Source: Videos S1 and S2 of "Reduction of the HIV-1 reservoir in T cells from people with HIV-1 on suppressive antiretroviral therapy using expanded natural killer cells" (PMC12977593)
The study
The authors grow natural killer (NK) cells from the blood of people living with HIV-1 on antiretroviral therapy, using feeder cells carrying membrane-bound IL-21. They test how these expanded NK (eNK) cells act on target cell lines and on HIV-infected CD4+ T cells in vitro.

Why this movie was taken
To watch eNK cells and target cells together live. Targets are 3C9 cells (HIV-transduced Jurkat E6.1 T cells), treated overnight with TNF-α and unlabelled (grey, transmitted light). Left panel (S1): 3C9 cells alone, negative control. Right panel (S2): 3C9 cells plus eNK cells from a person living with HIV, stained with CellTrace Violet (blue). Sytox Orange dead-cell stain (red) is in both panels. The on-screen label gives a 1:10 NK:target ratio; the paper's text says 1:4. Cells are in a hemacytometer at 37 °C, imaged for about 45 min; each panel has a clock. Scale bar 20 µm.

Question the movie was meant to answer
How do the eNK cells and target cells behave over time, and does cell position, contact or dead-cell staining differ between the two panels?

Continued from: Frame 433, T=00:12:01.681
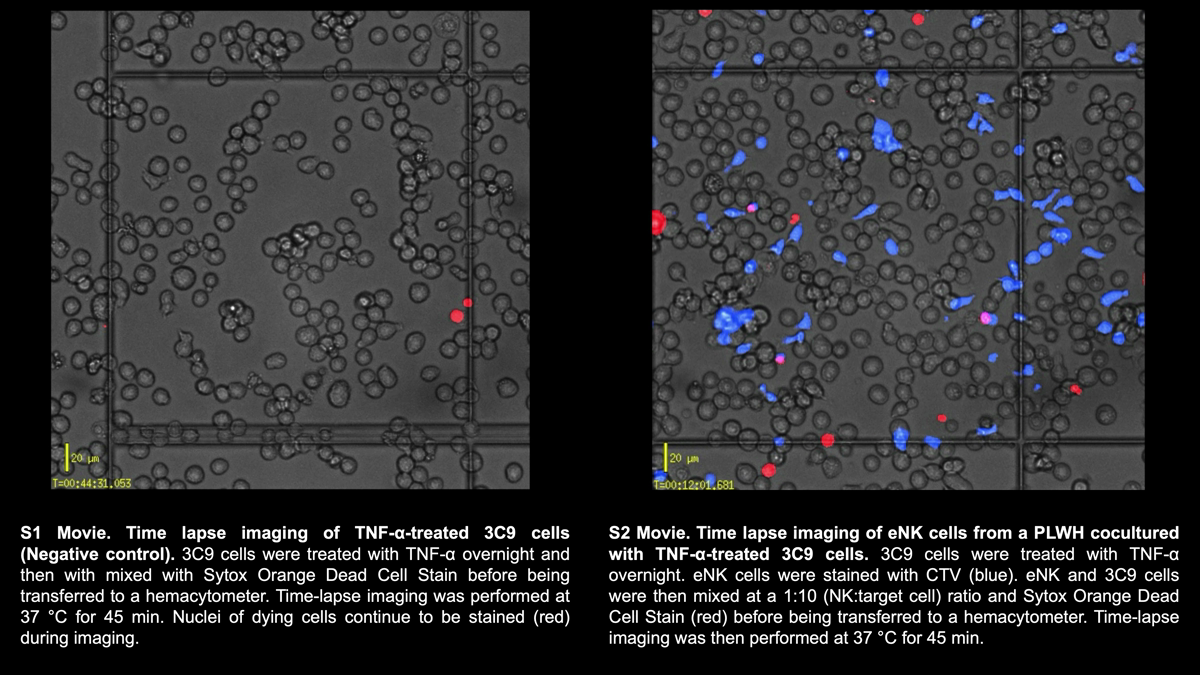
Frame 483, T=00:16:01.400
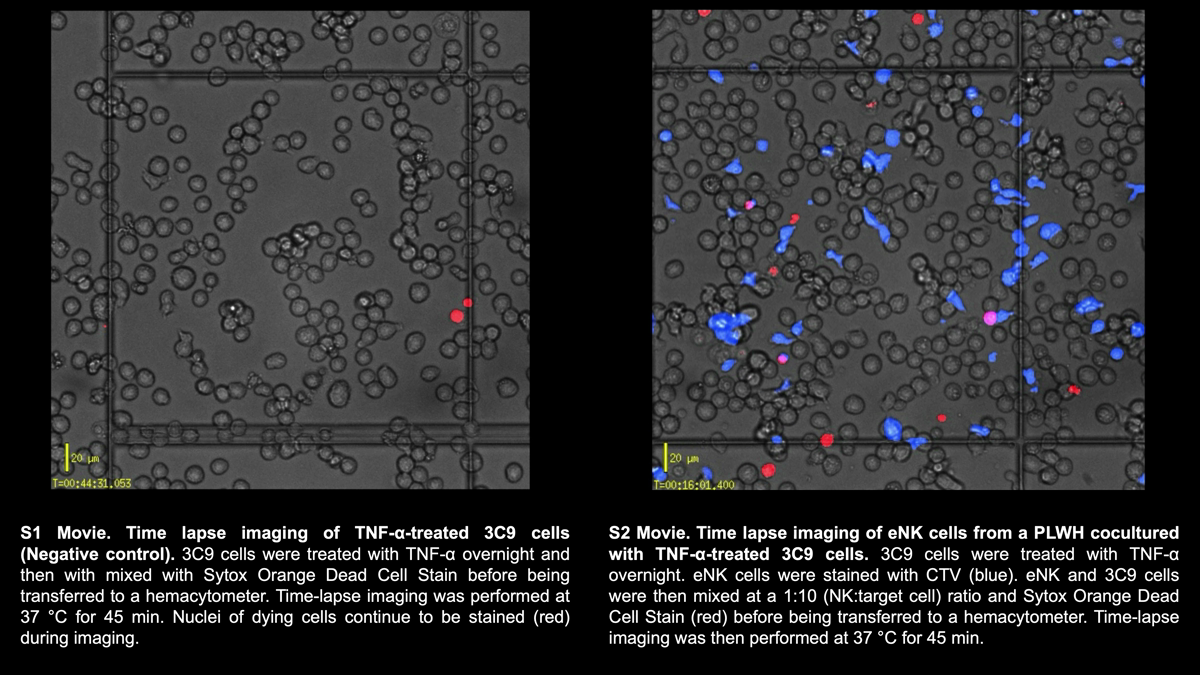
A target left of centre now proceeds to clear membrane failure beside eNK cells. It had been held next to a rounded eNK cell and had already turned pale and swollen; its faint Sytox specks, first visible at 12 minutes, spread and then condense into a compact body by about 15.5 minutes, with eNK cells on two sides. Swelling followed by slow dye entry fits perforin damage, with death-receptor signalling less likely at this speed, although no granule release is shown. The signal in the collapsed target above the upper clump also brightens.

More targets show the stage before dye. One 3C9 cell touching the upper clump is dark-rimmed at 12.5 minutes and pale by about 14, and beneath the lower-left clump adjoining cells swell and fade, with a faint Sytox speck nearby from 15 minutes.

The round eNK cell among bright-edged targets has stayed there throughout, as a sustained synapse would allow. More targets pucker and cluster elsewhere, some without eNK contact.

The upper clump loosens into round and angular parts. An elongated eNK cell crawls up to the double-positive body, which looks fuller; the dim CTV piece had stayed attached until the two overlapped. The far-left corpse has left the field.

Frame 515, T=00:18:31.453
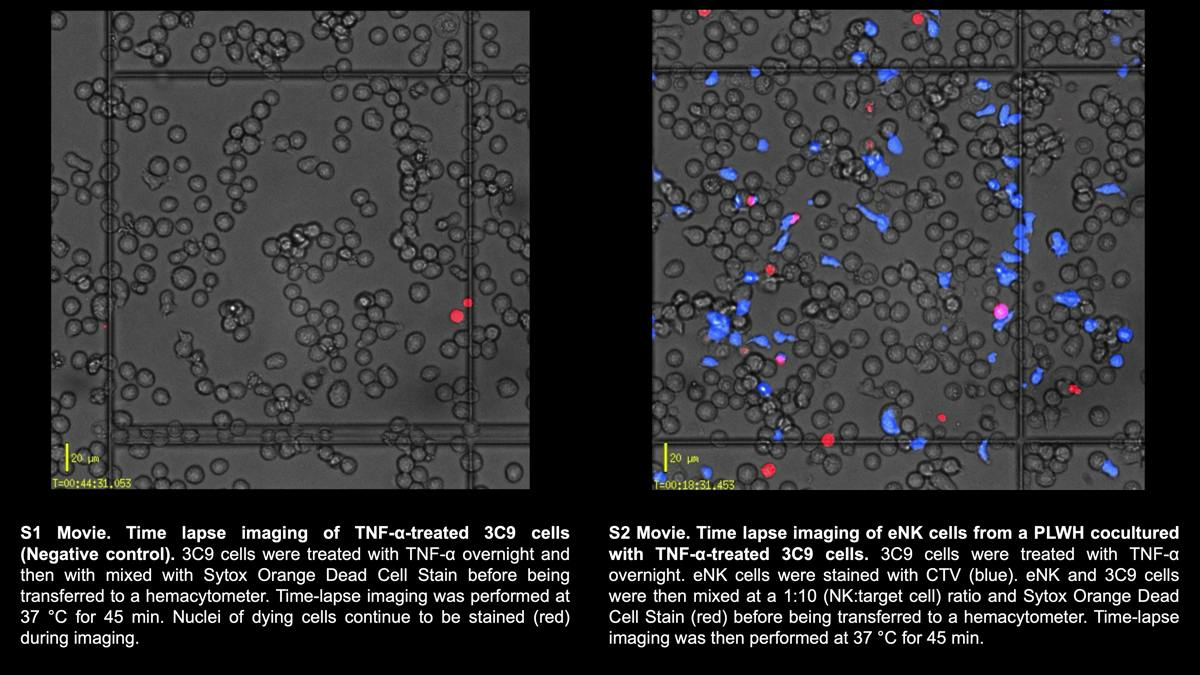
A further traceable target now takes up Sytox beside the upper eNK clump. It was dark-rimmed while touching the clump at 12.5 minutes and pale by about 14; faint Sytox specks appear in it at 16.5 minutes and grow into a small bright signal by 18.5. Contact, loss of the refractile rim, then dye entry makes an eNK hit the likeliest cause, with perforin still inferred. In the control, clustered targets gained no Sytox.

Below the lower-left clump, a faint Sytox signal that began about 15 minutes brightens slowly. The neighbouring pale, swollen targets against the clump stay almost dye-free, so injury can precede membrane failure by many minutes. The dead target left of centre was already compact and remains so, with an eNK cell alongside.

The round eNK cell keeps its place among puckered targets, while a different, angular eNK cell stretches into the upper clump and parts again, so lasting and brief contacts coexist. Another eNK cell reaches an old corpse, so CTV overlap there reflects contact. An eNK cell swings beneath the double-positive body, which shifts toward the grid line with its own dim CTV piece partly hidden; the visitor may be pulling it.

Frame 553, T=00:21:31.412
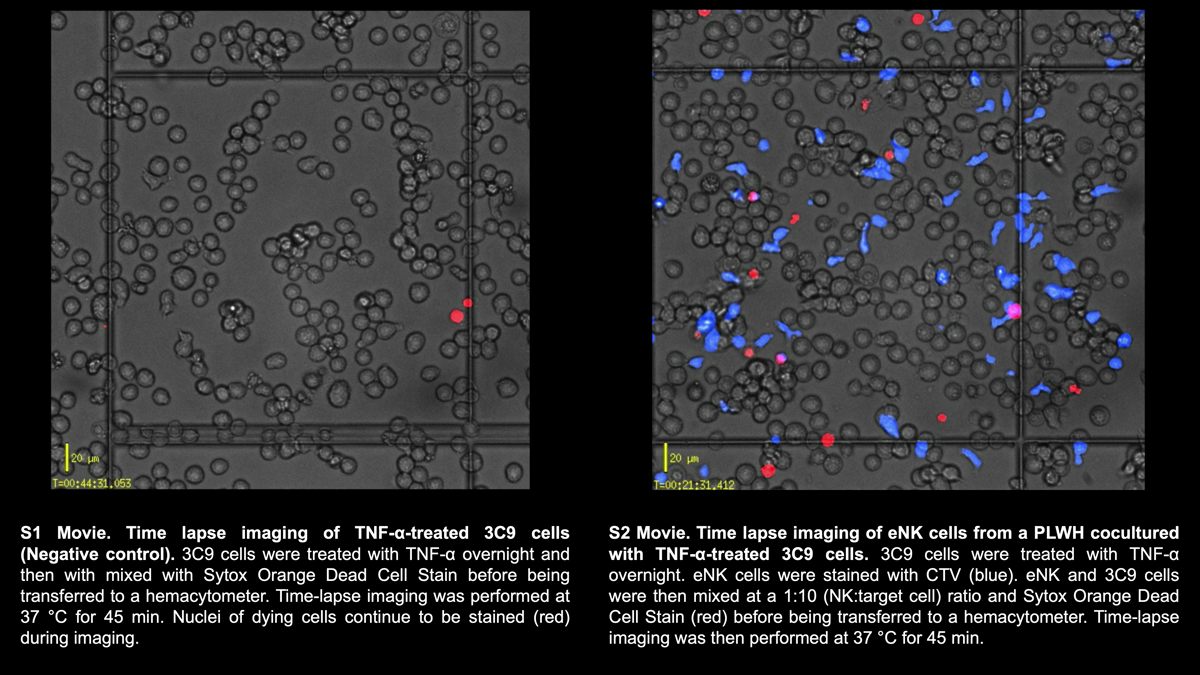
Suspected deaths advance while another target breaks down at the grid line. There, a refractile 3C9 cell gripped by eNK cells at 20.5 minutes bursts into blebs and loses its dark rim within about a minute, without yet taking up Sytox. This abrupt collapse beside eNK cells, like those seen earlier, would suit a lytic hit.

The weak signal beside the upper eNK clump strengthens into a compact Sytox spot that keeps close to the eNK cells as the group shifts; that target was seen dark-rimmed against the clump about six minutes before dye loss of its membrane was plain. The spot below the lower-left clump also becomes distinct. The brighter dead body left of centre shifts roughly 10 µm toward a neighbouring eNK cell, so it may be pulled or pushed.

In the middle of the square, one eNK cell rounds up and stays among targets for most of the three minutes. That arrest would suit a synapse, but its neighbours exclude Sytox. Another eNK cell leaves the puckered target group at lower left, which tightens without taking up dye, so either delayed injury or plain clustering is possible.

Elsewhere an eNK cell pulls off a corpse, leaving Sytox without CTV and confirming that their overlap was contact. The central eNK pair separates.

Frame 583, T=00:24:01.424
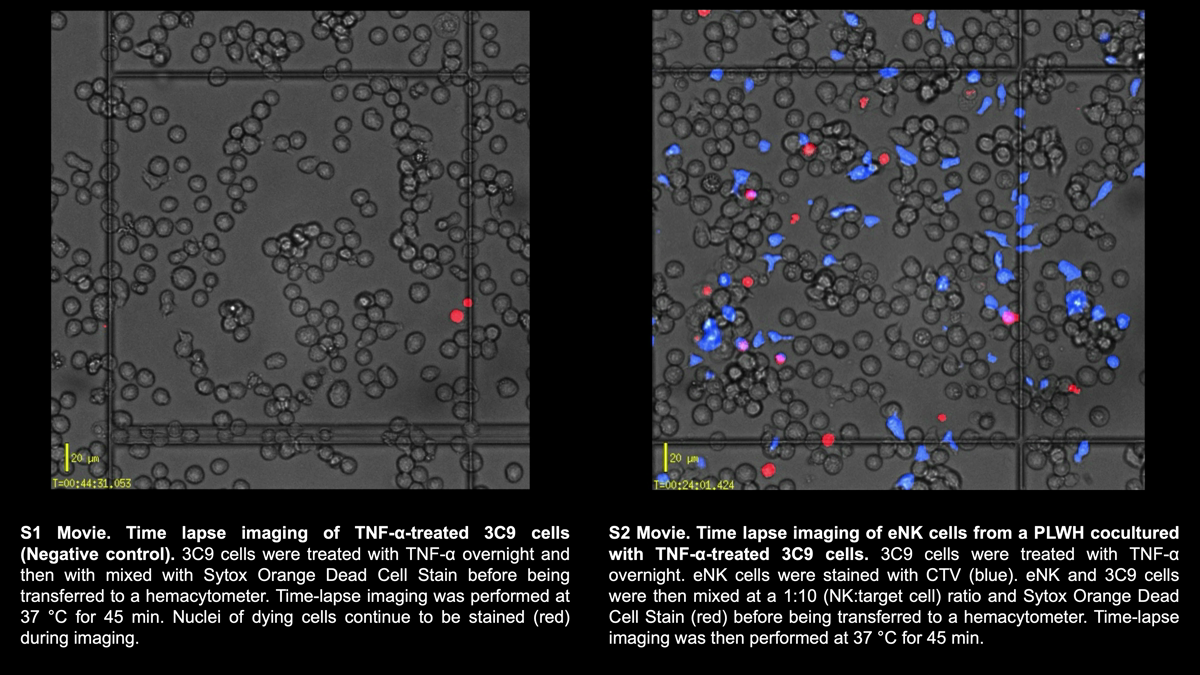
Death and injury spread beside eNK cells at several sites. At the right edge, a 3C9 cell caught between two eNK cells, dark-rimmed at 20.5 minutes, is pale and granular by 23, still without Sytox. The target that blebbed at the grid line is now a pale ghost, also dye-free, and another pale cell near the eNK cells of that line shows its first faint Sytox from about 22.5 minutes. Membrane failure therefore lags visible damage.

Left of the upper clump, the round eNK cell that has sat among puckered targets for well over ten minutes gains a Sytox signal at its edge, which becomes a bright, round body within about 90 seconds. The CTV-labelled cell stays compact and keeps its label, so a target held against it is the likelier victim than the eNK cell itself; the cells are stacked and the dying one was not seen intact. A second compact Sytox signal appears above the lower-left clump, near eNK cells.

At the right edge one eNK cell rounds up against the puckered targets while that group tightens. The round eNK cell in the middle also stays put with immediate neighbours intact, so prolonged contact does not always mean lysis.

The dead body beside the upper clump remains as those eNK cells partly separate.

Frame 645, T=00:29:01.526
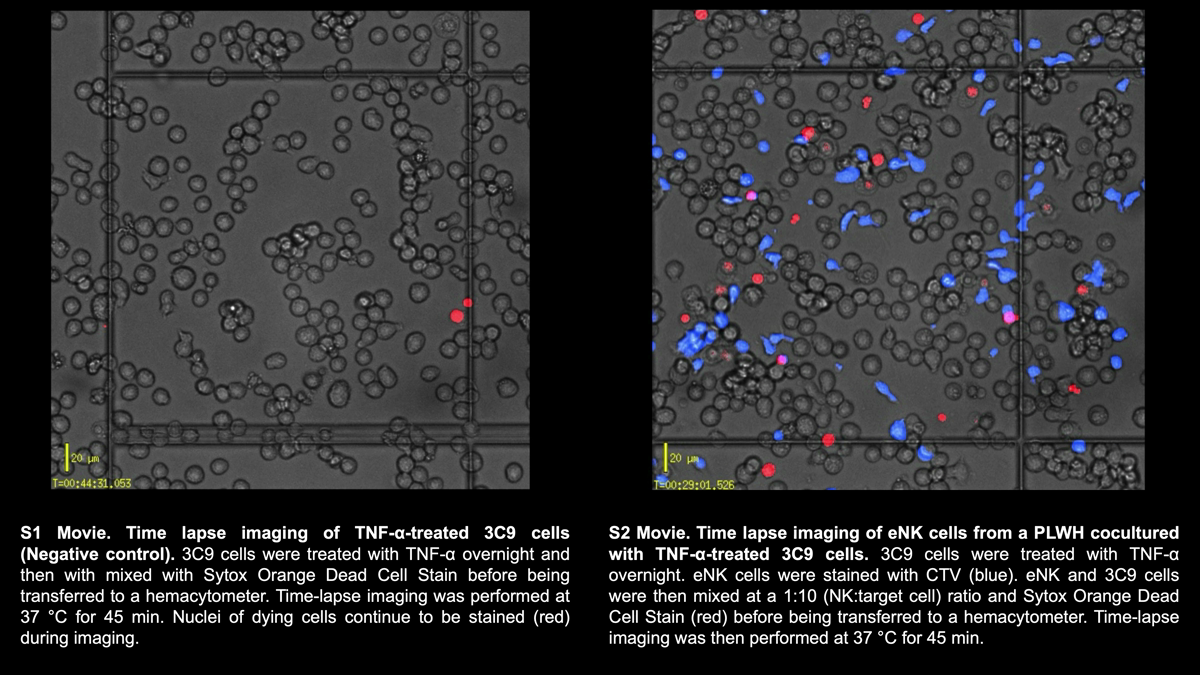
At the right edge, an eNK contact followed from an intact target now ends in death. The 3C9 cell between two eNK cells, dark-rimmed at 20.5 minutes and pale by 23, gains faint Sytox at about 24.5 to 25 minutes and holds a compact signal by 28. The same upper eNK cell then presses on a second neighbour, dark-rimmed at 25 minutes and pale and swollen by 27, still dye-free. One eNK cell thus appears to injure two targets in succession; in other work only a minority of NK cells kill serially (PMC4820656). Perforin and granzymes are the likely agents but are not shown.

Dye also enters targets hit earlier. The cell that blebbed beside eNK cells at the grid line becomes clearly Sytox-positive at about 28 minutes, some six minutes after its collapse. Below the upper clump, a target turns pale by about 26 minutes and takes up dye from 27, and the pale cell near the grid line and another left of the clump carry faint signals. The control showed no such increase.

Most of the puckered knot at the right edge still excludes Sytox.

Left of the upper clump, the round eNK cell swings from one side of its Sytox body to the other and stays attached.

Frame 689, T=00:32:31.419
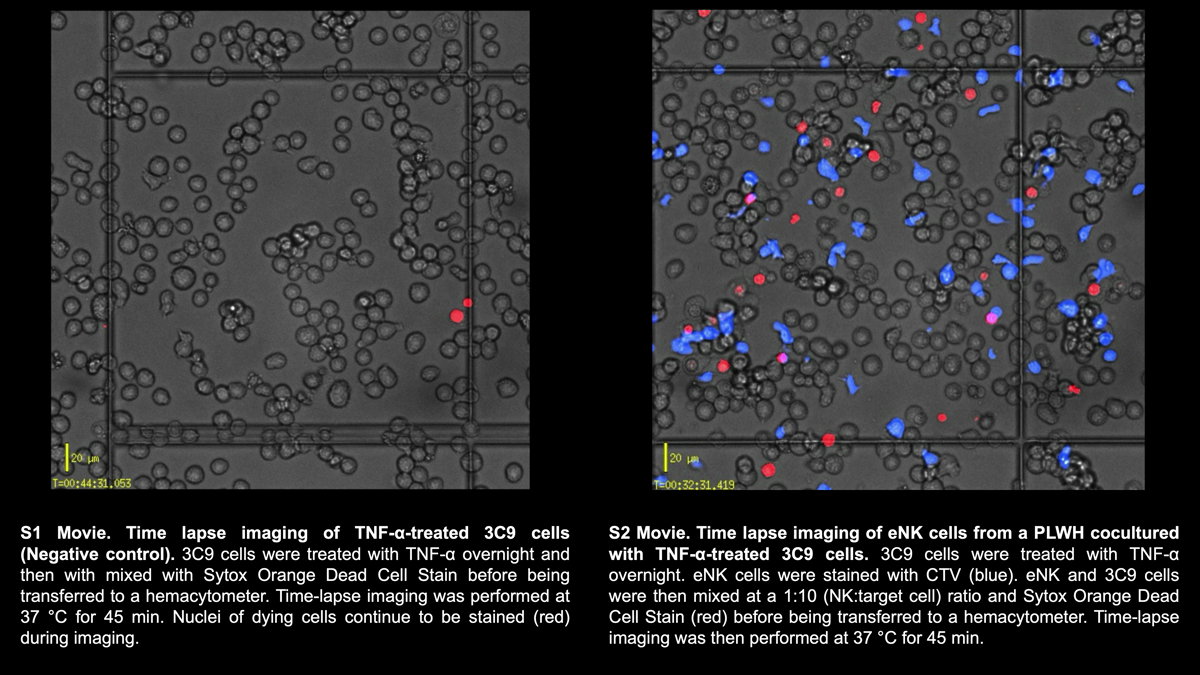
Targets injured earlier now go on to fuller membrane failure. Right of the grid line, the cell that had blebbed beside eNK cells about eight minutes before becomes a bright, compact Sytox body over about three minutes; the one below the upper clump also intensifies, and the small signal near the eNK cells of the middle brightens more modestly. At the right edge, the second swollen target of one eNK cell shows its first faint Sytox near 32 minutes, so that cell has now been followed through two probable kills. Such delays mean that the eNK cell beside a corpse need not be the one that hit it.

Above the lower-left clump, a Sytox body that was small at 29 minutes grows large and round by 32 as an eNK cell presses on it, although overlap or focus could exaggerate its size.

The eNK cells are also entering a target cluster that formed before them: CTV-labelled cells now sit inside the puckered knot right of the grid line. Clustering there came first, so puckering alone is a poor sign of attack. At the right edge, most targets of the knot still exclude Sytox.

Left of the upper clump, the round eNK cell remains against its Sytox body.

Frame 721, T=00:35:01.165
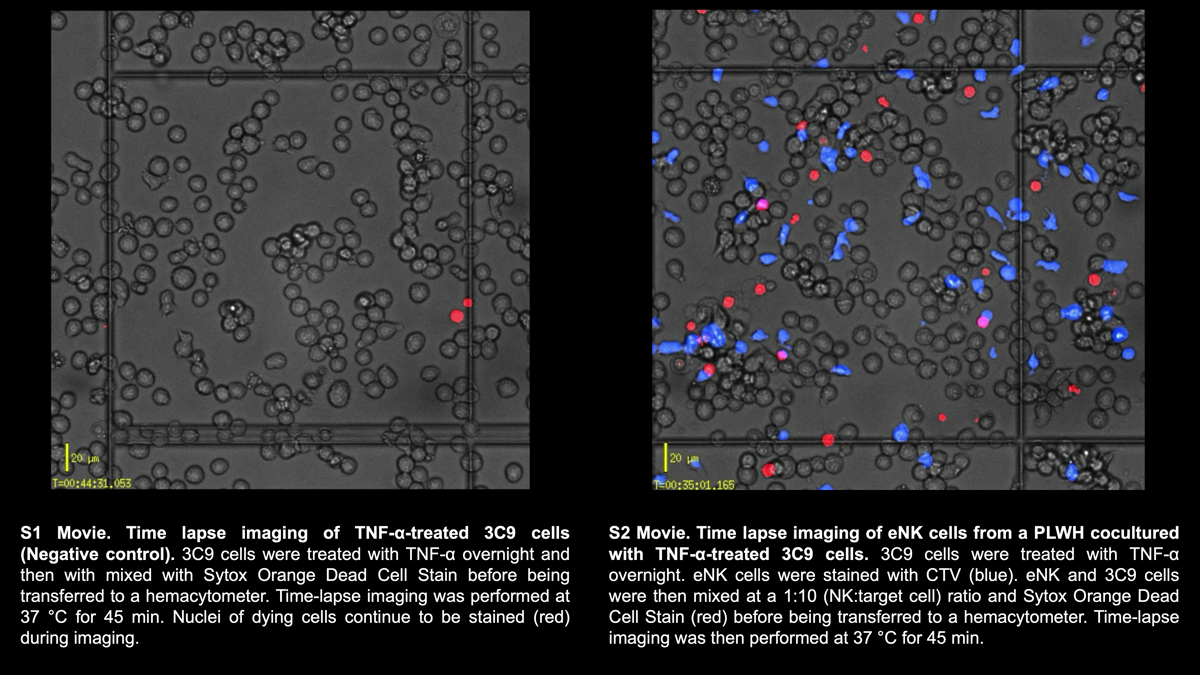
The eNK cells now show two outcomes of close contact: some leave living targets, while injured cells elsewhere continue to fail. The eNK cells inside the knot right of the grid line stretch and pull out to its lower border within about 90 seconds. The targets there exclude Sytox and merge with their neighbours, so entry into a knot was no commitment to kill. At the right edge, the second target of the upper eNK cell keeps a grainy Sytox signal inside a swollen, pale outline.

Above the lower-left eNK clump, another death follows the slow course. A puckered, dark-rimmed target near eNK cells turned pale at about 32 minutes; faint Sytox at 32.5 minutes almost vanishes, probably through focus, then becomes a round body by 34.5. The larger Sytox body nearby is no longer distinct, while patchy signal shows within the clump, so the eNK cells may have drawn it in.

Towards the left edge, the Sytox- and CTV-positive body first seen at about 3 minutes brightens and nearly doubles in area between eNK cells and targets. Its CTV supports a dead eNK cell or fragment, while the sudden growth could mean a dying neighbour beneath it or a change in focus, so it should not be counted as a kill.

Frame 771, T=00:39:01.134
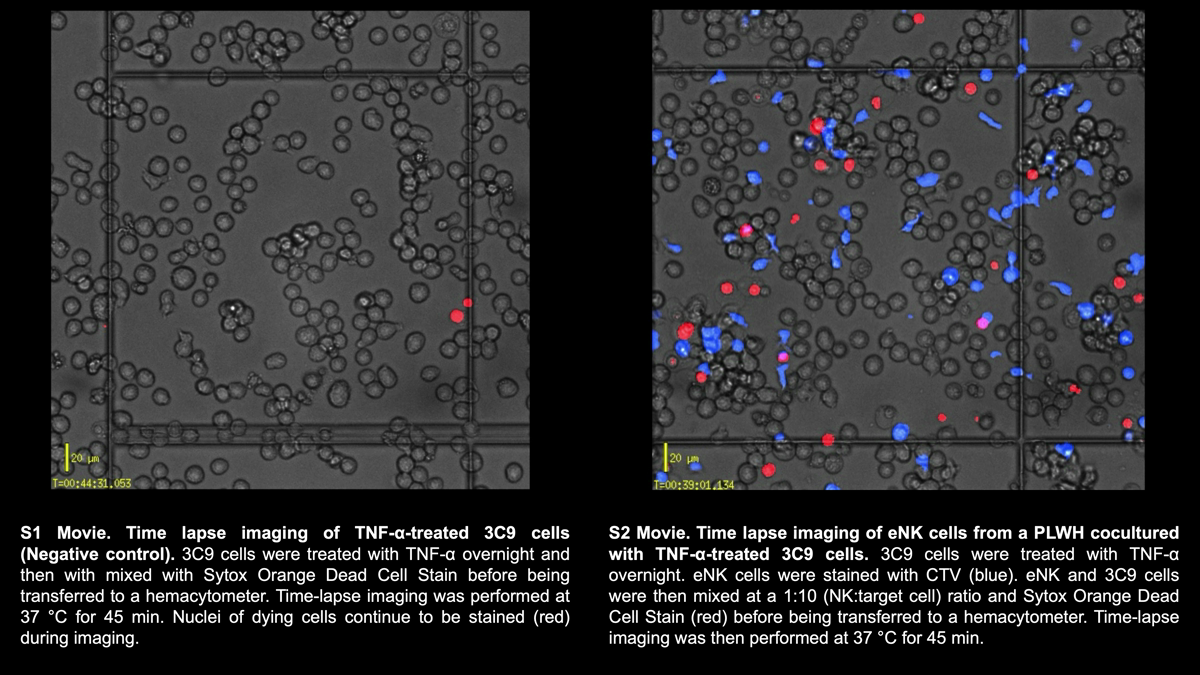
The eNK cells keep working in groups beside a growing number of dead targets. Left of the lower-left clump, a small Sytox corpse seems to become a broad body at about 35.5 to 36 minutes. A second Sytox body, patchily visible within the eNK clump just before, emerges against it, so two adjoining corpses explain the change better than one nucleus filling with dye; the eNK clump may have dragged one of them. At the upper clump, a weaker, patchy signal varies as eNK cells move over it, then ends as a large Sytox body, consistent with stacked or shifting corpses as well as fresh leakage.

At the right edge, the grainy leak in the swollen second target becomes a compact body, so both cells engaged in turn by one eNK cell have now lost membrane integrity. The adjoining knot loosens with most targets still excluding Sytox. In the knot beyond the grid line, eNK cells are inside again, so their earlier exit was not a final disengagement. Other eNK cells join into a chain across that line, probably through mutual adhesion.

Towards the left edge, the double-positive body travels roughly 20 µm and keeps its CTV, favouring a dead eNK cell or attached fragment over chance overlap.

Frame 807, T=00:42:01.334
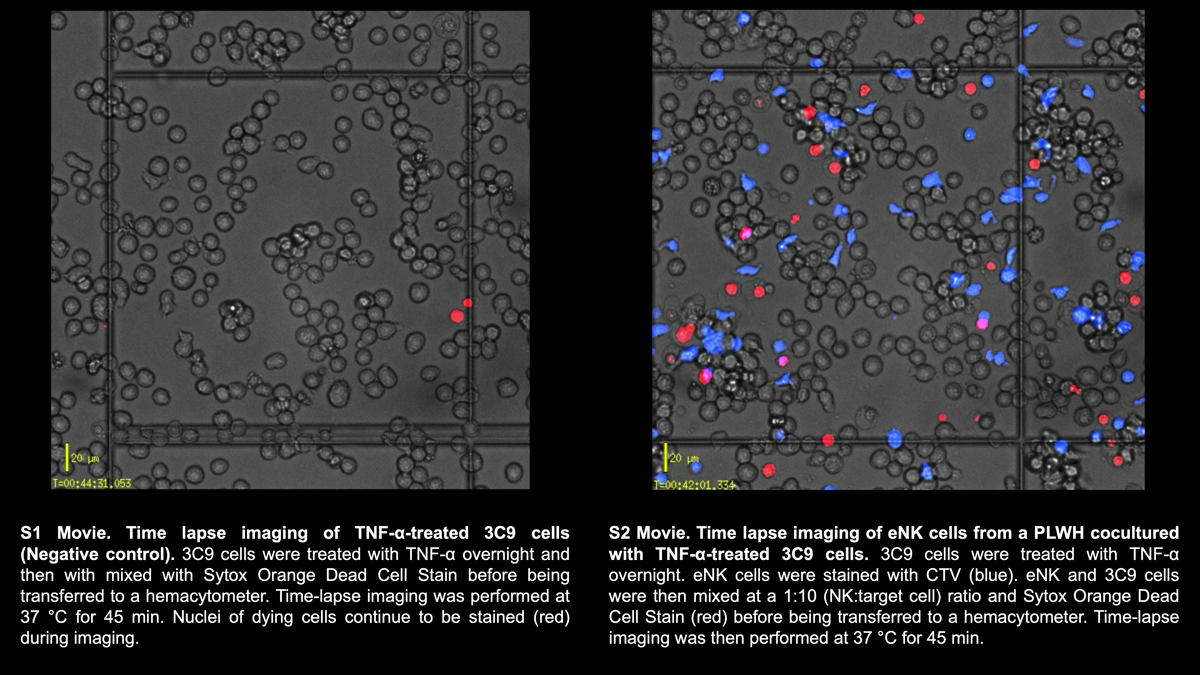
The eNK cells continue serial contacts, but little clearly new membrane failure appears in these three minutes. In the middle, the round eNK cell stays among targets, turns more angular and gains an eNK neighbour, while the adjoining 3C9 cells pucker and crowd. That would suit a sustained synapse with early injury, yet these targets still exclude Sytox, and controls puckered too. At the right edge, eNK cells also remain pressed against their knot without obvious new deaths.

The chain across the grid line partly breaks up: one eNK cell moves off into the square, while a thin process reaches from the chain toward the knot above, probably a trailing tail or membrane tether.

The large Sytox body at the upper clump becomes compact within about a minute. Condensation, focus or separation of overlapping corpses could explain it, so its earlier size was weak evidence of progressive failure. Below the lower-left clump, an old corpse gains CTV overlap, probably because an eNK cell has moved onto it. Extra Sytox bodies near the lower right may have entered the field.

